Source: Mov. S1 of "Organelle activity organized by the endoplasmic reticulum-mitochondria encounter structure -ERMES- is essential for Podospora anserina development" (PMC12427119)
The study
The authors film organelles in living hyphae of wild-type and mutant strains to ask what ERMES, a protein complex tethering the endoplasmic reticulum to mitochondria, does in organelle dynamics, growth and sexual development. The mdm10-1 strain carries a thermosensitive missense mutation (L420P) in MDM10, a mitochondrial outer-membrane component of the complex.

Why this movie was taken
It accompanies the description of mitochondria in distal regions of mdm10-1 leading hyphae (beyond about 150 µm from the tip), apparently growing at 27°C, the permissive temperature. Mitochondria carry IDH1-mCherry (red), a tagged mitochondrial isocitrate dehydrogenase expressed from its own locus. Top panel: red fluorescence alone; bottom panel: the same field merged with bright field. Septa, which divide the hypha into compartments, are crosswise walls in bright field. Confocal imaging; 103 frames; printed clock 0000 to 10:04, probably min:s (about 6 s per frame). Scale bar 5 µm.

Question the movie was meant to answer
How are mitochondria shaped and distributed within and between hyphal compartments in this strain, and how do they behave over time?

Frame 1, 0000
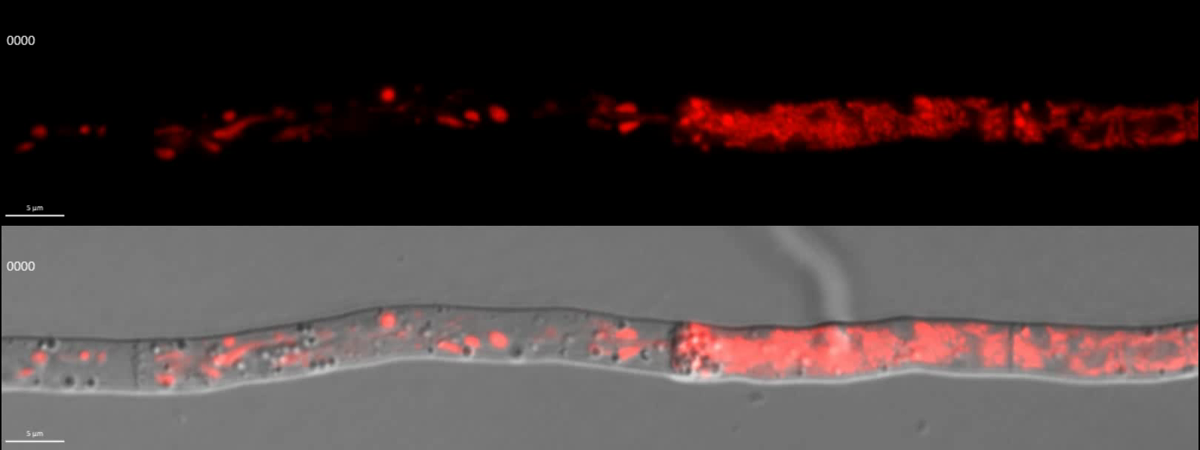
A leading hypha of *Podospora* is a tube divided by septa, whose central pores normally let cytoplasm and organelles pass between compartments unless they are plugged. In filamentous fungi, mitochondria are typically moved along the cytoskeleton and reshaped by fusion and fission. ERMES tethers them to the ER, supporting lipid exchange and, in yeast, normal tubular shape; MDM10 also helps assemble outer-membrane proteins, so a defect in the mutant need not come from tethering alone. The movie asks how mdm10-1 mitochondria are shaped and shared among compartments far from the tip.

IDH1-mCherry, which marks the mitochondrial matrix, shows a very uneven distribution. In the long compartment between the first two septa, about 45 µm, mitochondria are sparse: separate round bodies and a few short, thick rods. Just across the next septum they fill nearly the whole compartment as a crowded mass, and they remain dense beyond the third septum, around unlabelled spaces that could be nuclei or vacuoles. The abrupt step at a crosswall suggests that mitochondria are not mixing freely there, perhaps because the pore is closed or transport is poor. Refractile granules cluster at this septum, but their identity is unknown. One frame cannot show whether exchange has stopped.

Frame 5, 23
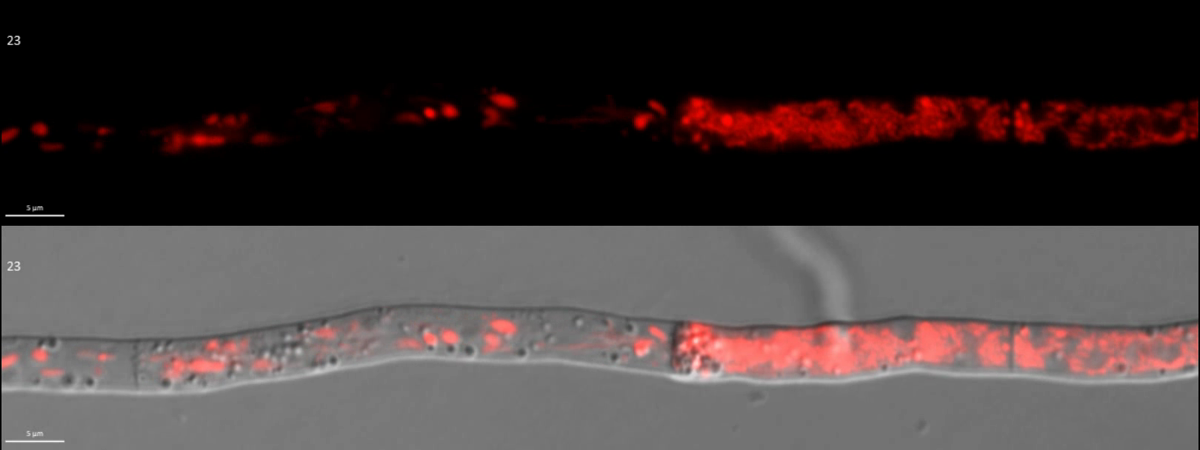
The mitochondria in the sparse compartment are mobile, while those packed behind the second septum hardly move. Within about 23 s the separate matrix-labelled bodies regroup. The pair nearest the crowded septum shifts about 2 µm toward it and stops just short. In mid-compartment, rounded and rod-shaped bodies travel several micrometres, probably at 0.5 µm/s or more, although 6 s sampling makes identities uncertain. Refractile granules shift too, so motor-driven transport and cytoplasmic flow are both possible.

The dense mass keeps its outline and its sharp edge at the septum, as do the granules clustered there, and no body is seen crossing. This weakens my earlier idea that poor transport leaves the compartment sparse. A closed or obstructed pore could explain the step, but so could an open pore that mitochondria seldom pass, or crowding that holds the mass in place; 23 s without a crossing cannot separate these. Past the third septum, the mitochondria rearrange slightly around the unlabelled spaces.

Faint threads near the crowded septum suggest that some thin tubules persist beside the swollen bodies, unless they are blurred by motion or focus.

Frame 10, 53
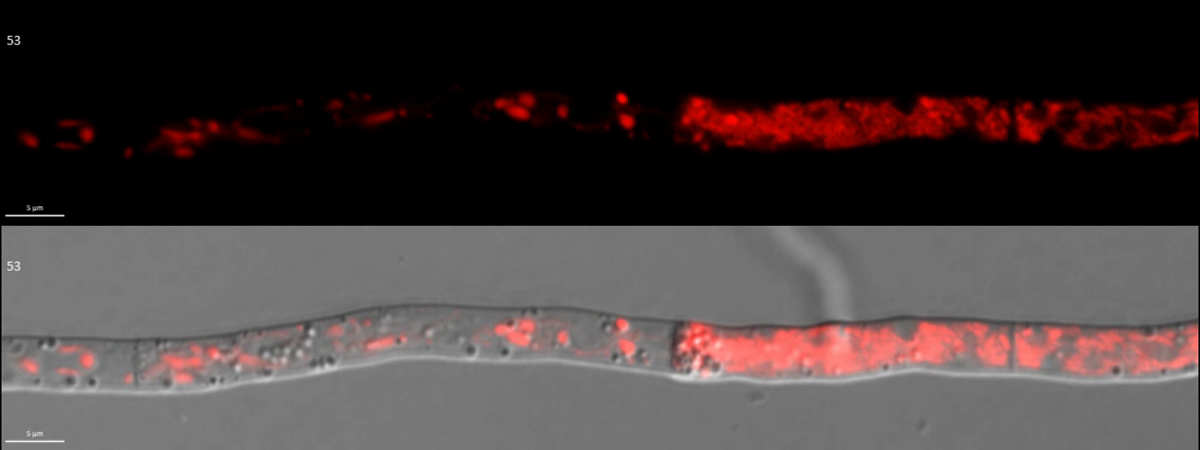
The mitochondria in the sparse compartment now look less like isolated bodies and more like swellings on, or beside, a fine tubular network. Faint IDH1-mCherry threads persist near the crowded septum in successive frames while bending, and around 47 s they arch between the mid-compartment group and the pair beside the septum. This supports the thin tubules suggested earlier and makes blur unlikely to explain them all. It also qualifies my first description of the bodies as separate, since some may be joined, although continuity of the matrix is not resolved.

The swollen bodies move unevenly. Between about 23 and 41 s, mid-compartment bodies shift roughly 4–5 µm toward the crowded septum and gather into a cluster, which then stays nearly in place. The pair beside the septum backs away by about 2 µm, reversing its earlier approach. Such opposing movements argue against uniform bulk flow and fit cytoskeletal transport or pulling along tubules, though local flow could contribute.

The packed mitochondria hold their position, and none visibly crosses the septum.

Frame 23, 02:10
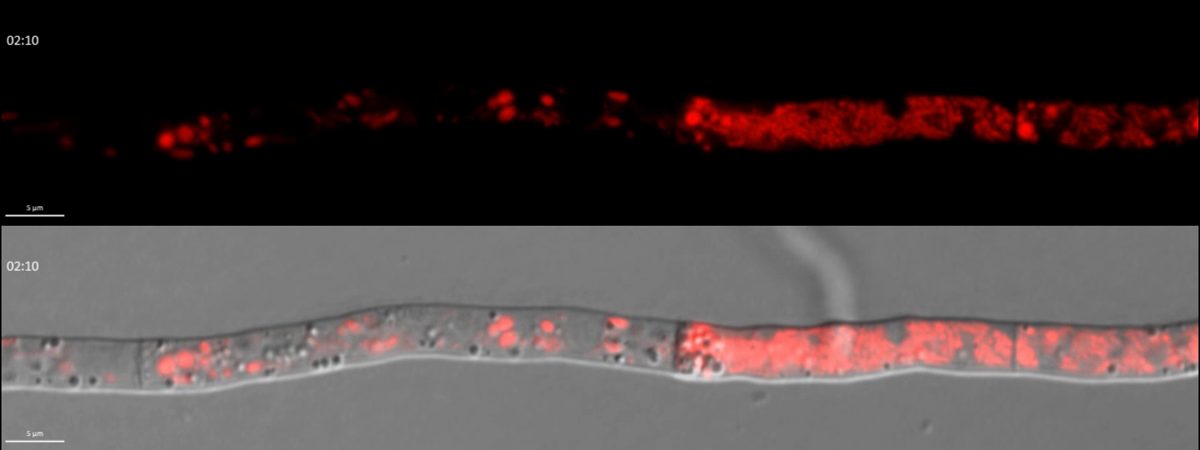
The mitochondria in the sparse compartment now mostly hold station while changing shape, so their transport is intermittent. The mid-compartment group stays within a few micrometres for over a minute but resolves from a tight cluster of irregular bodies into more distinct, rounder ones. Beside the first septum, slender elements give way by about 01:34 to a few swollen bodies, some over 1 µm wide, which persist. Fusion, swelling or retraction of tubules could each produce this, and end-on views of rods could contribute. Faint threads remain near the crowded septum, so the tubular component is not lost.

Beyond the first septum, mitochondria stay mobile: a wavy tubule is present from 01:11, the label in that stretch has fallen by more than half by 01:34, and bright bodies then return. No crossing is visible.

The packed mass keeps its edge at the septum but is not frozen: relative to the wall, its unlabelled spaces and surrounding mitochondria begin to creep together toward the second septum, by roughly half a micrometre. Bright rounded bodies also stand out next to the second and third septa, suggesting that swelling is not limited to the sparse compartment, although some may have moved into focus.

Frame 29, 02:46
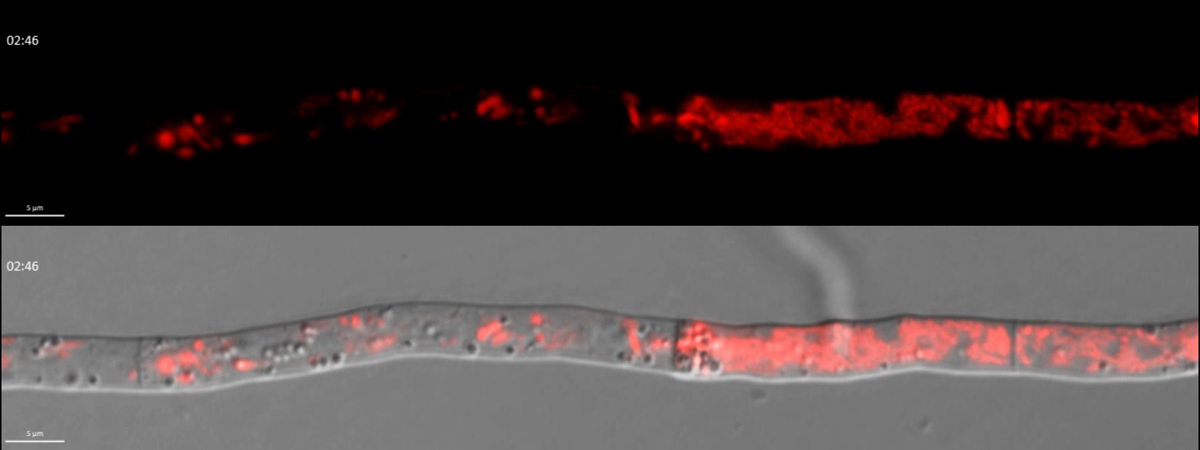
Mitochondria now seem to be passing septa. At the third septum, a bright body on the far side disappears between 02:22 and 02:28 as a similar one appears directly opposite. In those 6 s the matrix label within about 2 µm of the wall falls by a third on the far side and rises by about a fifth on the near side, as expected of one mitochondrion pulled through the pore. Two opposite focus changes remain possible at this sampling but are less likely.

Near the second, crowded septum, mitochondria change shape rather than staying as fixed swollen bodies. About 5 µm from the wall, a compact body dims by 02:22, then an oblique rod takes its place, and by 02:46 it is a bent element roughly 3 µm long. If this is the same organelle, swelling is reversible; turning from an end-on view or replacement through focus could look alike. At 02:46 label also appears between it and the wall, in line with a bright body pressed against the crowded side, while label just inside drops by nearly a tenth. A mitochondrion may be starting through here too.

The clusters beside the first septum and in mid-compartment mostly stay put, and the packed mass keeps its edge, so any exchange is small.

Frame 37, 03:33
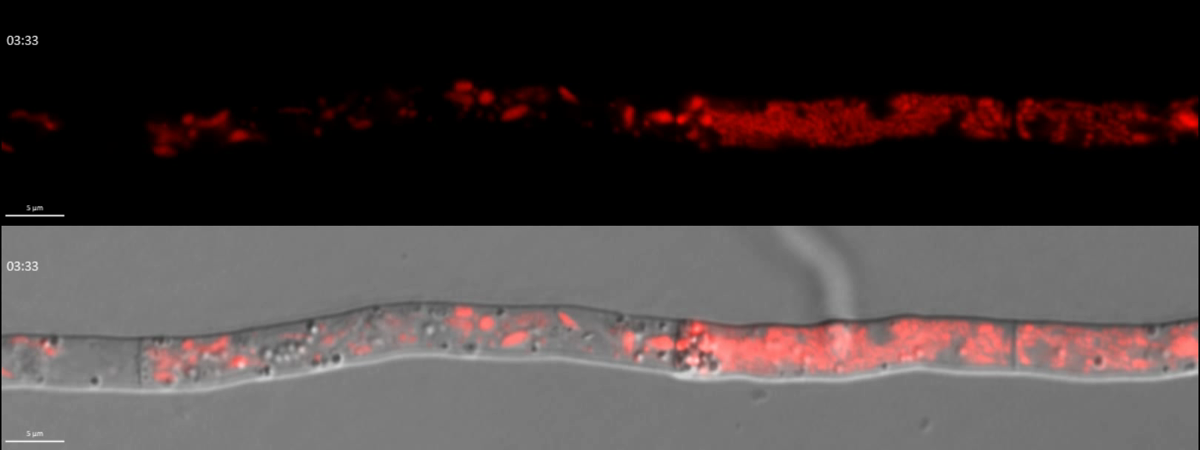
Mitochondria appear to be squeezing from the crowded compartment into the sparse one. From 02:51, beads of matrix label lie in line on both sides of the crowded septum, almost touching it. By 03:21–03:33 the bead on the crowded side has shrunk while that on the sparse side has become larger, as expected of mitochondria drawn through a narrow pore. Bodies gathering separately against each face could look similar, and the pore itself is not resolved. Meanwhile the packed mass creeps about 0.7 µm toward this septum, which would keep feeding it.

The bent element nearby separates into a rounded body and a rod, looks joined again, and ends as two short rods. This suggests flexible or transient connections, but fusion and fission are not resolved.

Elsewhere in the sparse compartment, mitochondria change shape in place. Beside the first septum, the rounded bodies persist until about 03:09, then give way to an irregular, branched-looking cluster by 03:27, so swelling looks at least partly reversible. Fusion or stretching along the cytoskeleton could produce this, though rotation or focal shifts could mimic it. In mid-compartment, a compact body elongates into a rod by 03:03 and barely moves until 03:15, then several elements redistribute within about 18 s.

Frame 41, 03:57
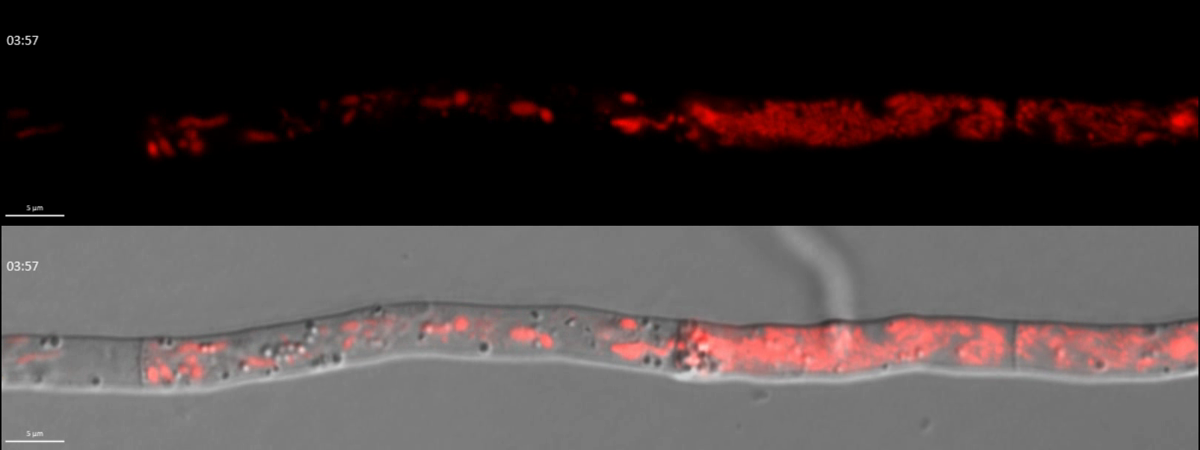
The mitochondria at the crowded septum finish what looks like a passage into the sparse compartment, and show the clearest case yet of swollen and tubular forms interchanging. The body touching the sparse face lengthens by 03:39 as label just inside the crowded side falls by about a tenth, and its small counterpart at the wall is then barely visible. By 03:45 it has drawn together with its neighbour into a rod between 4.5 and 5 µm long that has left the wall. Emergence through the pore fits the matched loss and gain, although the pore itself is not resolved.

By 03:51 the rod has a bulge at the end away from the septum. At 03:57 that end is a swelling over 1 µm thick, tapering into a thin, wavy tail toward the septum. Fusion followed by uneven redistribution of matrix along a tubule would explain this sequence, as would one flexible organelle coming fully into focus; close overlap remains possible. It strengthens the view that some swellings sit on tubules. The tail could be pulled by the cytoskeleton or tethered near the septum.

Beside the first septum, the branched-looking cluster resolves into a rod and several stubby bodies without dispersing. The packed mass keeps its septal edge, so the compartments remain distinct.

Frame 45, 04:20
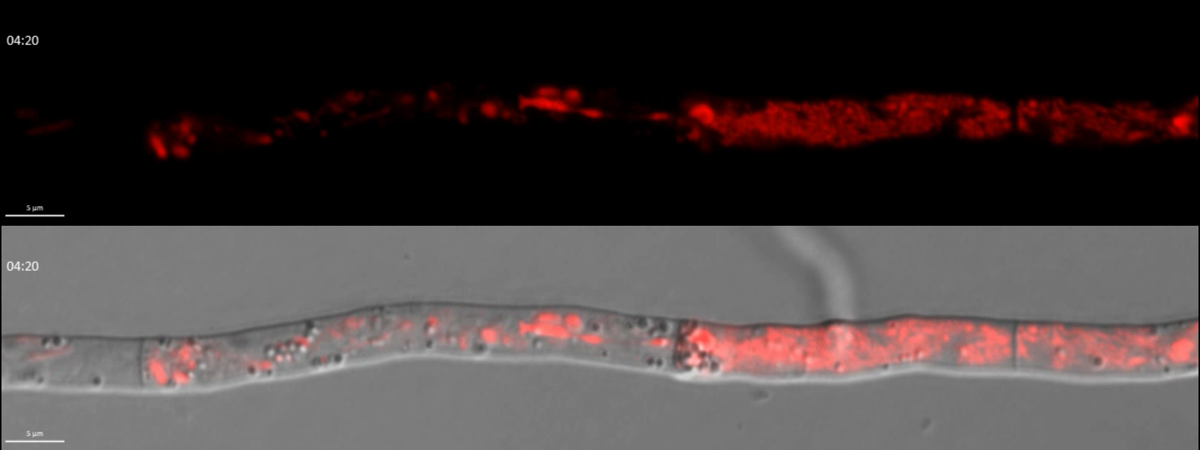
The mitochondria nearest the crowded septum now pull back into mid-compartment, apparently leaving one end behind. By 04:09 the swollen element has become a longer, wavy rod while a pair of round bodies moves about 2.5 µm toward it. From 04:15 the two groups meet and form a thick, irregular cluster that moves further from the septum. Fusion is possible, but close contact would look the same.

A narrowing tail trails from this cluster through a bulge and a very faint thread toward a bead of matrix label about 2 µm from the septum. The bead stays put from 04:15 to 04:20 as the bulge recedes by about 1.5 µm. A tubule stretched between a motor-pulled end and an anchored one would explain this, supporting the swellings-on-tubules view, although continuity is unresolved.

Beside the first septum, rods again give way to rounded bodies. A rounded body also brightens just inside the crowded compartment, but the mass keeps its edge and no crossing is visible.

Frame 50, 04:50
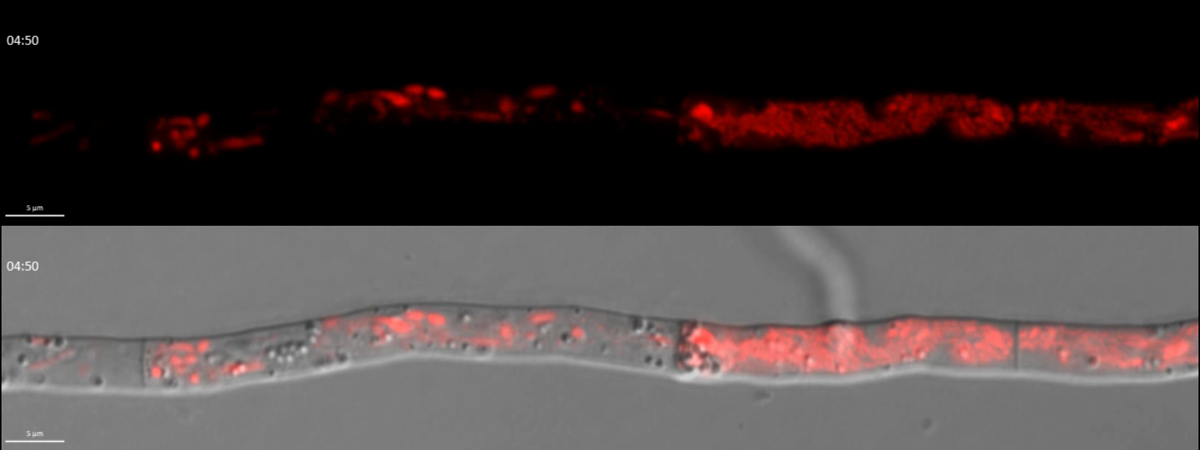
The mitochondria of the sparse compartment make a long run away from the crowded septum, most likely carried along cytoskeletal tracks. A pair of swollen bodies in the mid-compartment cluster travels about 11 µm in 30 s: roughly 6 µm in the first 6 s (near 1 µm/s), then slower, with a near-halt or slight reversal around 04:38 before it moves on. A round body alongside stays within about 2 µm, initially drifting the other way as the pair passes, which argues strongly against bulk flow.

Matrix-labelled material beneath the pair is drawn into a thin element several micrometres long by 04:32, as expected of a tubule under tension, although aligned separate mitochondria could look alike.

The bead near the crowded septum stays behind without a traceable link to the cluster. My stretched-tubule idea therefore gains no support there: the connection may have broken, thinned or never existed. Beside the first septum, a rod about 3 µm long persists from 04:38 next to rounded bodies. The packed mass changes contour around unlabelled spaces but keeps its septal edge.

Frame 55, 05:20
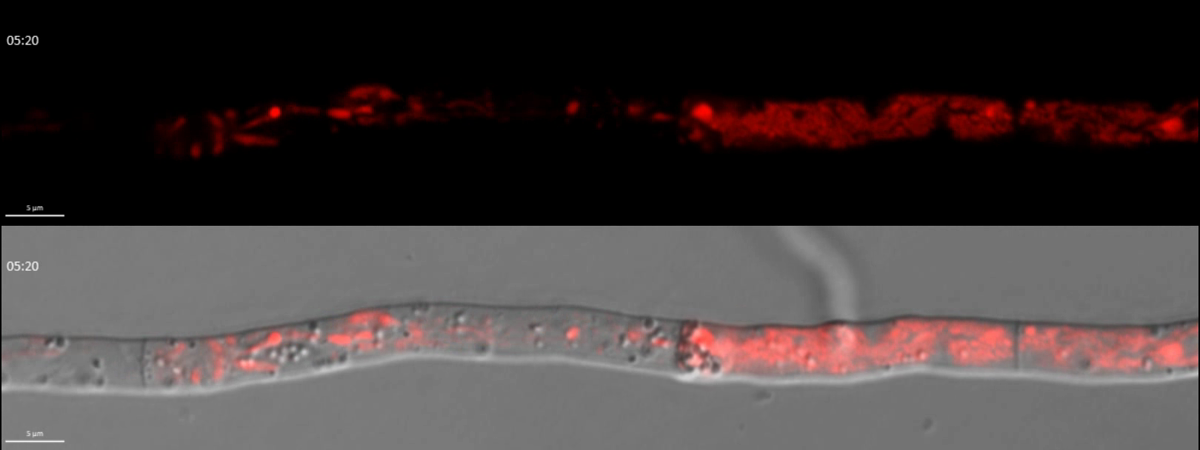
The mitochondria of the sparse compartment shift further toward the first septum, extending the earlier run, and one gives the clearest view so far of a swelling flanked by thin tubule-like extensions. A thick, spindle-shaped element moves roughly 4 µm between 04:56 and 05:02, then slows sharply. By 05:14 its matrix label has concentrated into a bright bead, and at 05:20 this has a tapering tail on one side and a faint thread on the other. Matrix gathering locally along a tubule would explain this, although adjoining mitochondria could look continuous. A rod about 4 µm long just beneath it stays still from 05:08, so transport is still selective.

Toward the crowded septum, two rounded bodies converge and seem to touch at 05:14. Only one remains there at 05:20, but another body lies nearer the septum, so separation is as plausible as fusion. Most other bodies have left this half, while the packed mass keeps its septal edge and none visibly crosses to refill it.

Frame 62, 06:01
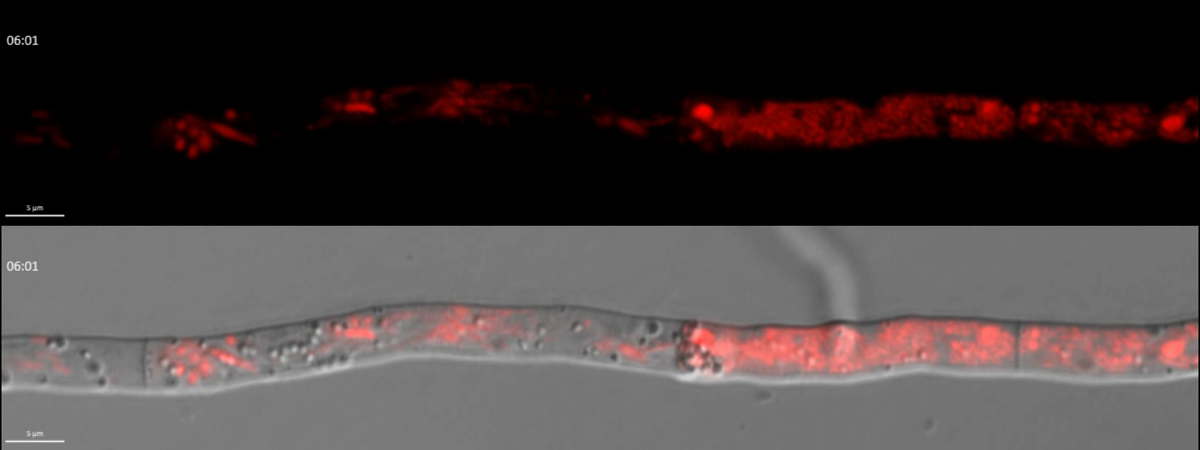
The mid-compartment mitochondria reverse course and drift back toward the crowded septum, while spreading into a finer array. The bright bead is no longer distinct at 05:26, where a curved rod lies, and by 05:32 rods nearby merge visually with the neighbouring group. From 05:43 this group forms a streaky bundle, leaving a gap behind it. At 06:01 dim, crossing strands are centred roughly 6–7 µm nearer the crowded septum, with a bright rod behind them. Matrix flowing back along tubules, or swellings being stretched by transport, would explain this; an altered focal plane could expose similar strands. The earlier run therefore did not sort mitochondria permanently to one end.

Near the crowded septum, a rounded body retreats about 3–4 µm by 05:32 with a faint thread toward the septum, and a tapering rod occupies this area at 06:01. Tethering remains possible, but no passage is visible. The cluster beside the first septum stays put as rounded bodies and an oblique rod, and the packed mass rearranges only internally.

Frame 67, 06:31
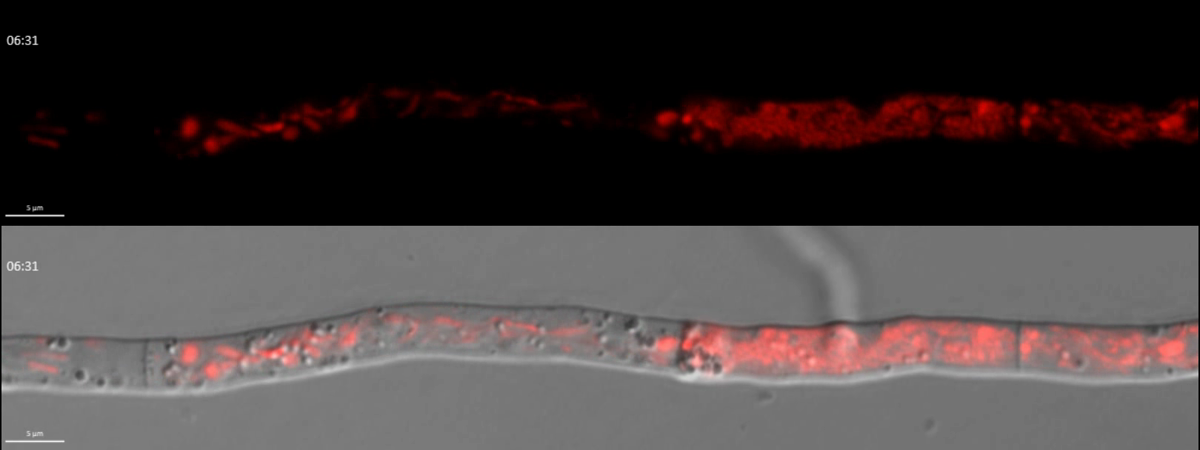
A mitochondrion very probably passes from the crowded compartment into the sparse one. The long-lasting rounded body just inside the crowded septum extends to the wall at 06:25. At 06:31 it is gone, a small bead remains at the septum, and a bright body lies directly opposite on the sparse side. In that 6 s interval, label just inside falls by nearly a fifth, the largest such drop so far, while label near the septum on the sparse side rises by a similar amount. A dim body about 3.5 µm away at 06:25 could have moved up instead, but it alone looks too faint to supply the gain without a focus change. The packed mass as a whole has crept about 0.4 µm toward this septum since 06:01.

The mid-compartment mitochondria spread in both directions, so the sparse compartment becomes a more continuous, mostly tubular array. From 06:07 to 06:25, chunky matrix-labelled bodies shift several micrometres toward the first septum, reaching the cluster there by 06:31. Meanwhile the streaky bundle thins into fine strands toward the crowded septum. Opposite transport stretching tubules between them would explain this, although changing focus may contribute. Beside the first septum, small bodies and a rod give way by 06:19 to two distinctly swollen bodies, so swelling still arises as tubules form elsewhere.

